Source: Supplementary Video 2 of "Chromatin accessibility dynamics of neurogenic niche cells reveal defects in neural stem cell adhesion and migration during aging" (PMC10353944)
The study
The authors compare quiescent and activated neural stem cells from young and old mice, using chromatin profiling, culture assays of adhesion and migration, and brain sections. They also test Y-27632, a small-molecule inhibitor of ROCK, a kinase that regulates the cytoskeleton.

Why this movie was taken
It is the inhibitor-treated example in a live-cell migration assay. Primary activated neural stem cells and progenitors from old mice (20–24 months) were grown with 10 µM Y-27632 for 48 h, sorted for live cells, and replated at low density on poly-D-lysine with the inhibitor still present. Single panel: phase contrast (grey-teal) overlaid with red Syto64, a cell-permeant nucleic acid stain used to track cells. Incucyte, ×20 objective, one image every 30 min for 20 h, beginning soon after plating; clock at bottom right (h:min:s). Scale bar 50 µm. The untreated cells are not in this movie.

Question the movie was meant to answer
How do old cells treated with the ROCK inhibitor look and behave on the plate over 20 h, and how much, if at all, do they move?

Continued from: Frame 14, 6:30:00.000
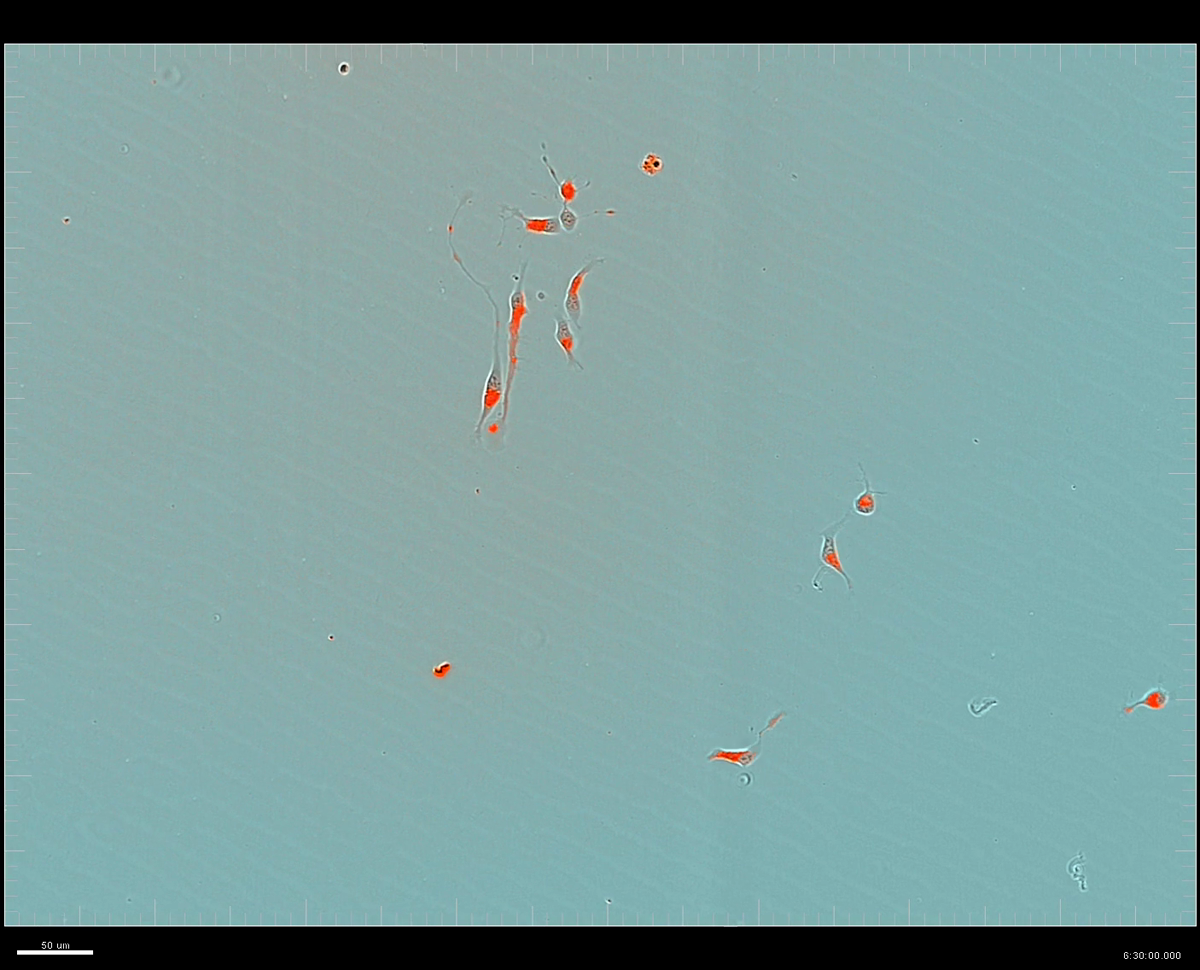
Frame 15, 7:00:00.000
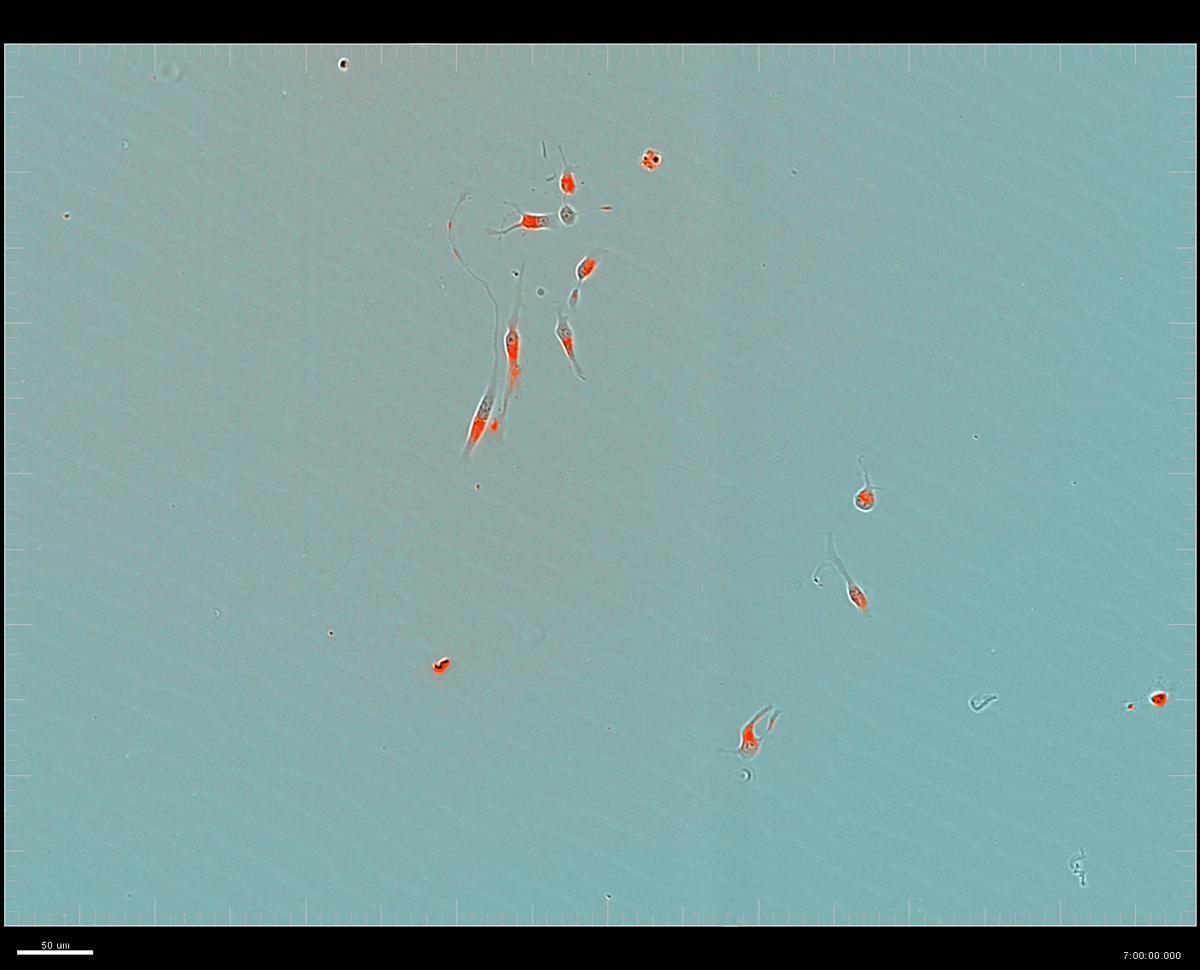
Most of the movers now pass the soma along a process with the rear still anchored, whichever direction they choose. The long-process cell returns nearly 30 µm toward its old base, stained cytoplasm ahead of the probable nucleus, as its former front thins into a tail. Its polarity reversal has become real travel. Beside it, the first mover slows to about 15–20 µm, still trailing its long process.

The putative daughters diverge: one soma moves roughly 20 µm away, leaving a small stained swelling on a fine strand, probably a lagging rear, while the other mainly lengthens its front and keeps its pale body in place. In the separated pair, one cell jumps about 35 µm; its strand to its partner is no longer visible, and a forked tail remains.

One cell dies rather than moves. The compact cell at the field's edge, which held a short stained process until 6:30, shrinks within 30 min into a bright-rimmed body with dark clumps, and its process breaks into fragments, as in apoptosis. Nothing here shows the cause; replating stress, drug and dye are all possible, and a related SYTO dye killed cultured neurons (PMC3599614).

The touching pair's granular bodies stay put as new processes replace beaded remnants. A solitary cell redirects its stained cytoplasm toward its former rear, suggesting another reversal. Residual forces can therefore move somata under Y-27632.

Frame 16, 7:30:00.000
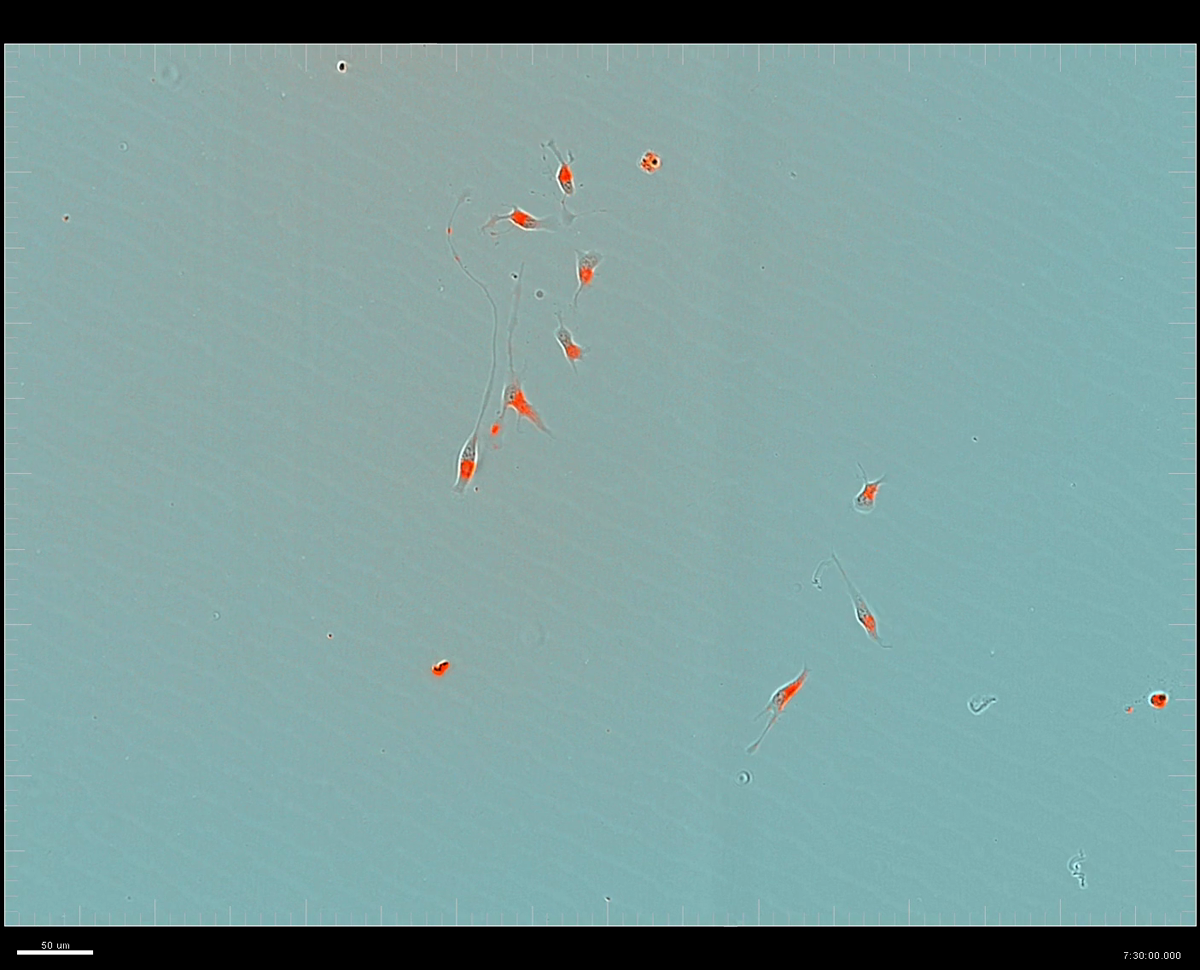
Nuclear follow-through now reaches cells that had stalled. In the touching pair, one cell's granular body, probably its nucleus, moves roughly 20 µm to rejoin its stained cytoplasm, leaving a flattened remnant with fine strands. Its long immobility was therefore a delay, not a failure to move. The solitary cell's apparent reversal also becomes real travel: its soma advances about 35 µm with a tail behind.

The long-process cell moves about 40 µm back but does not simply retrace its path. Stained cytoplasm enters a new side branch, bypassing the still-attached old base, so it steers by branching as the first mover did earlier. The first mover speeds up again to about 30 µm, its rear still anchored.

The putative daughters barely travel. One loses its rear swelling, probably by reabsorption, and its stained cytoplasm shifts toward its sister; the other shortens its front and sprouts side spikes. Their post-division polarity was thus brief. Movement remains intermittent, perhaps because protrusion, nuclear transport and rear release are only loosely coupled under Y-27632.

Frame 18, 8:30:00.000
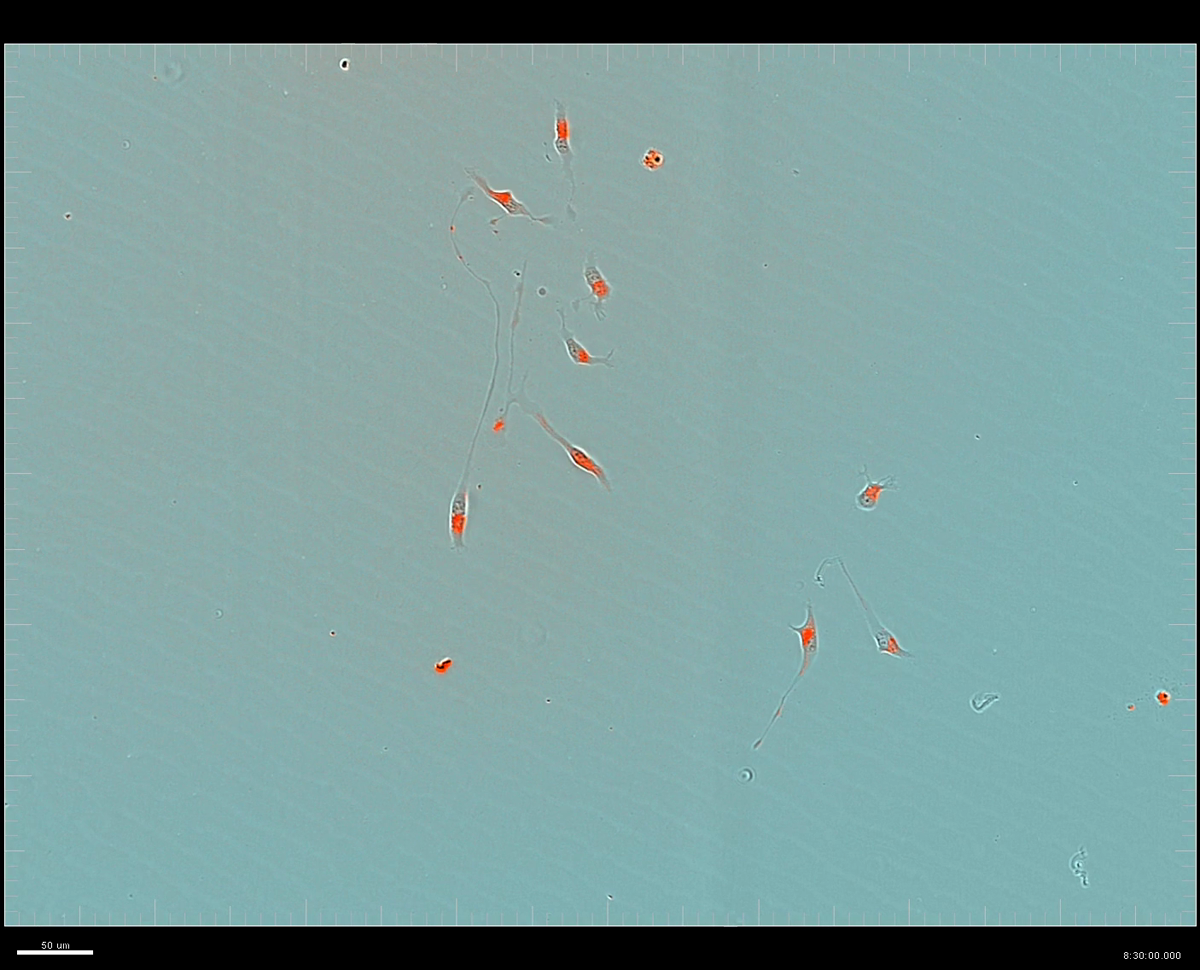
The long-process cell now completes its turn: its stained cytoplasm stretches into the side branch by 8:00, then its granular soma follows, about 20 µm in the first half hour and 40 µm in the second. At the turning point it leaves a three-way junction joining the stained old base and both trailing arms, so a soma can pass a fork without first freeing its other processes. The first mover goes more steadily, nearly 20 µm per half hour, paying out a tail now roughly 200 µm long.

The formerly touching pair diverges. One cell advances about 25–30 µm, drawing out a tail to its flattened remnant; the other moves about 15 µm into a new branch while its old process shrinks to fragments. Two distant cells also advance, about 40 and 20 µm, with anchored tails.

The putative daughters mostly rearrange their processes, and a spiky cell stays put. Somata therefore translocate well under Y-27632, while persistent tails fit weak rear contraction or sticky poly-D-lysine; without untreated cells, these cannot be separated.

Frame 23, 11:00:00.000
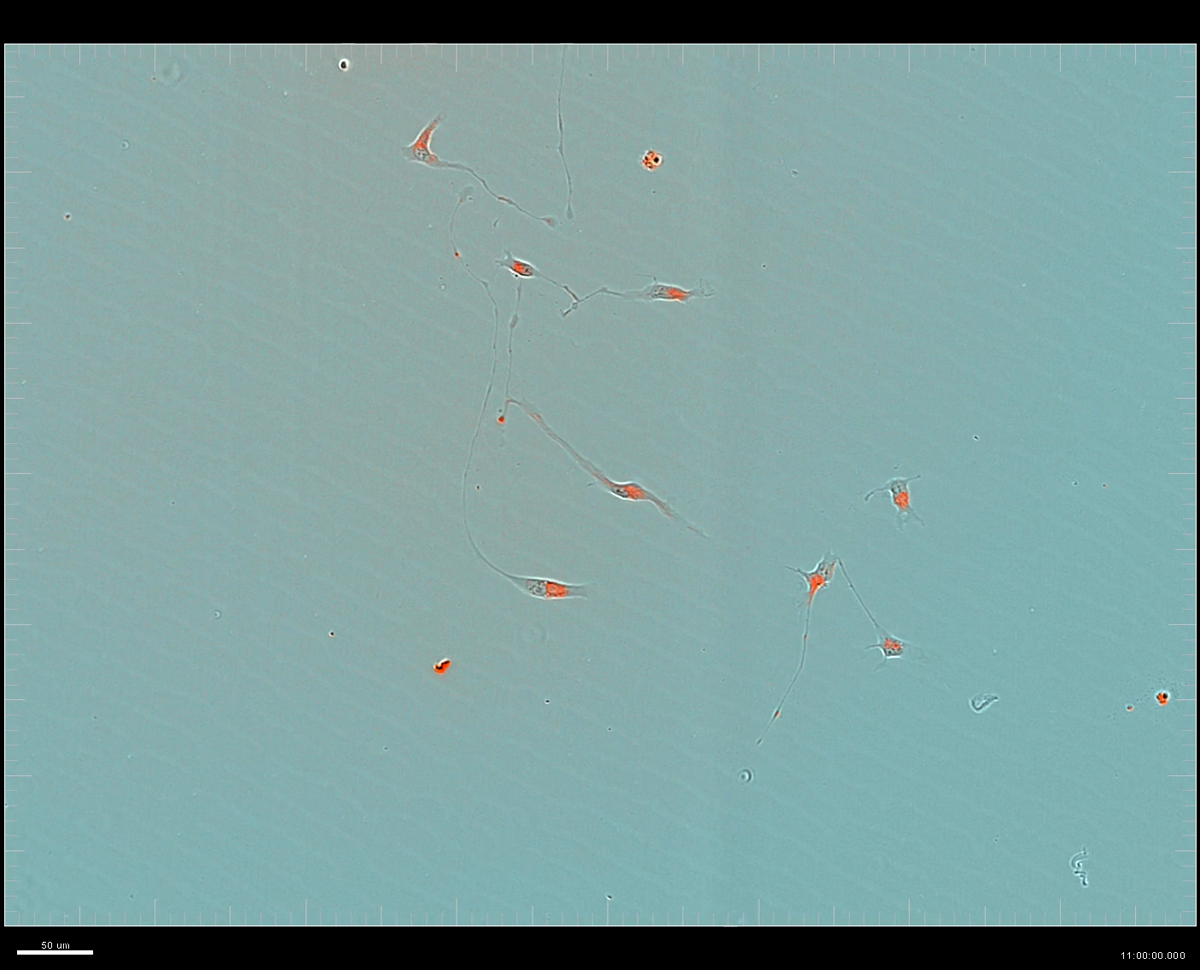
The division products now become migratory: each puts stained cytoplasm into a new process, and its soma follows. One glides about 50 µm away from 9:30; the other polarises back toward its sister, then advances roughly 45 µm in the last half hour, passing her trailing process. Contact with that tail evidently does not stop it.

The first mover turns nearly a right angle by bending its front rather than branching, advancing about 10–20 µm per half hour on a tail nearing 300 µm. The long-process cell inches forward with small back-slips as its old base compacts. One formerly touching partner leaves the field, its tail still anchored; the other slows, then sends stained cytoplasm into a new process at an angle.

Advances also remain reversible. A distant cell gains about 70 µm by 10:30, then falls back roughly 35 µm and turns spiky, while its neighbour loses its front and returns. Tethered rears may pull somata back when front adhesion fails, probably through membrane tension or residual contractility.

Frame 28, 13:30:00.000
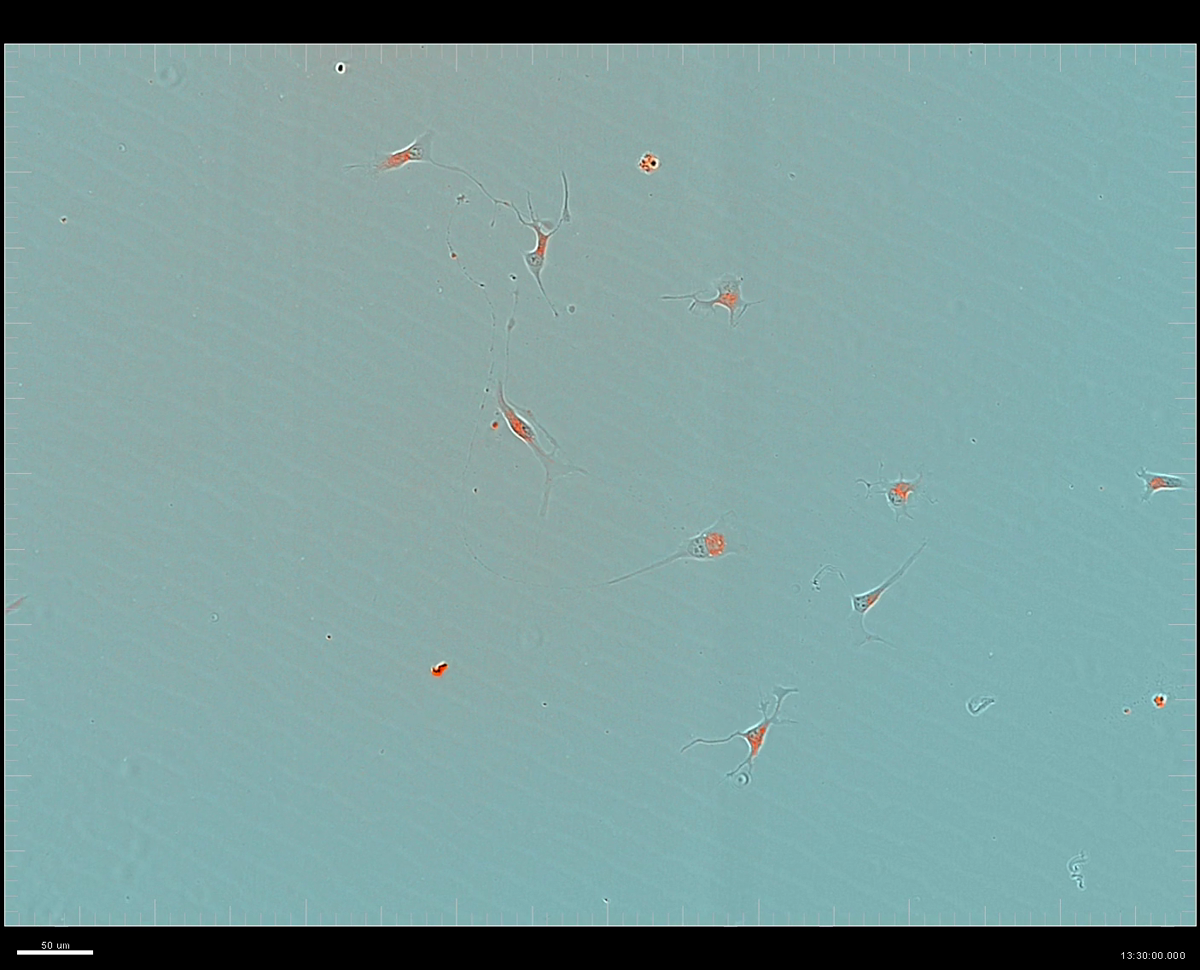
Rear release, long delayed, now happens, so the persistent tails were not permanent anchors. The first mover keeps its pace of about 20 µm per half hour, and between 13:00 and 13:30 its long tail shortens to a roughly 70 µm taper, leaving a faint dotted track. Its oldest stretch already lies in beads, suggesting breakage as well as retraction. Release brings no clear burst of speed, so the tail was probably not limiting it. The tail of the partner that left the field also lets go, shrinking toward its anchored end to an upright stump of about 35 µm by 13:00.

The long-process cell reverses again: it becomes multipolar by 12:00, fills the process toward its old base, then moves its soma in, ending about 80 µm back.

One division product advances about 35 µm by 12:00, frees its tail, then stalls and turns spiky; its sister reaches another cell's tail and backs off.

Two distant cells meet side by side at 12:00, then part, one ending about 105 µm from its 11:00 position. Contact repulsion is possible. The long tail one of them had strung from a curled fibre, debris that was on the plate before it arrived, is reduced to a stub, so tails can be broken or pulled in under Y-27632.

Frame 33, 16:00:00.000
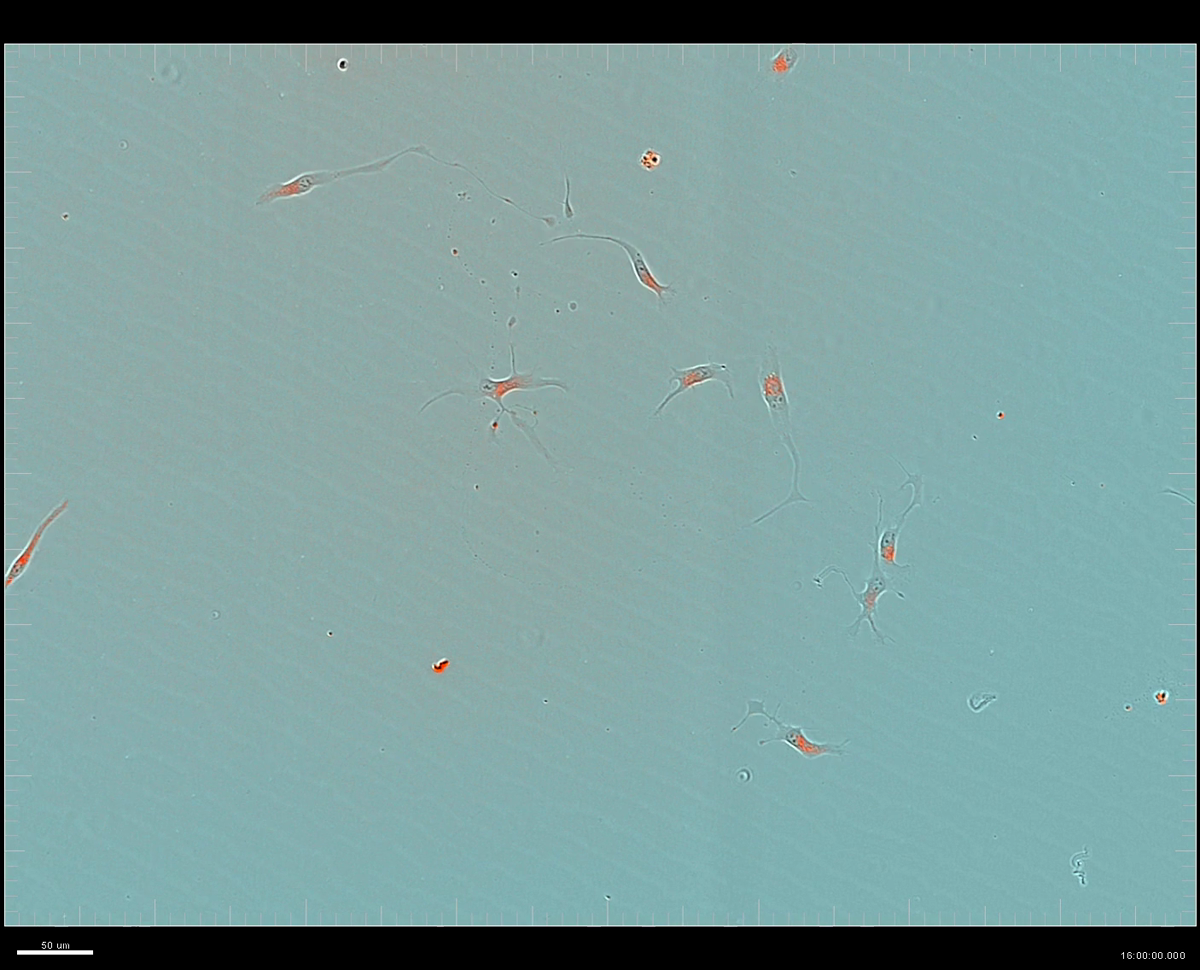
Rear release now works alongside soma advance in the first mover, which makes a sharp turn. It advances about 25 µm per half hour until 14:30, then slows as it spreads and opens a side branch. Stained cytoplasm enters first, then the granular soma follows at about 35 µm per half hour, leaving a three-way junction. The old tail's tip comes forward roughly 100 µm over the interval, so the cell no longer just pays out rear length. Residual contractility or membrane tension may do this.

Other cells still stretch their rears. In the upper group, the other division product travels about 50 µm by 14:30, slides back and becomes multipolar, then runs about 70 µm the other way, its new tail passing the foot of the upright stump left by the departed cell. The remaining partner of the old touching pair glides about 70 µm away on a tail of roughly 180 µm.

The long-process cell backs a further 30 µm by 14:00, then stays multipolar and nearly stationary, its competing processes perhaps preventing a dominant front. Beside the curled fibre, one cell stays multipolar and nearly in place, while the spiky cell, almost stationary until now, polarises after 14:30 and travels about 60 µm to abut it. A long pause is therefore not loss of motility, and contact repulsion, if real, does not prevent approach.

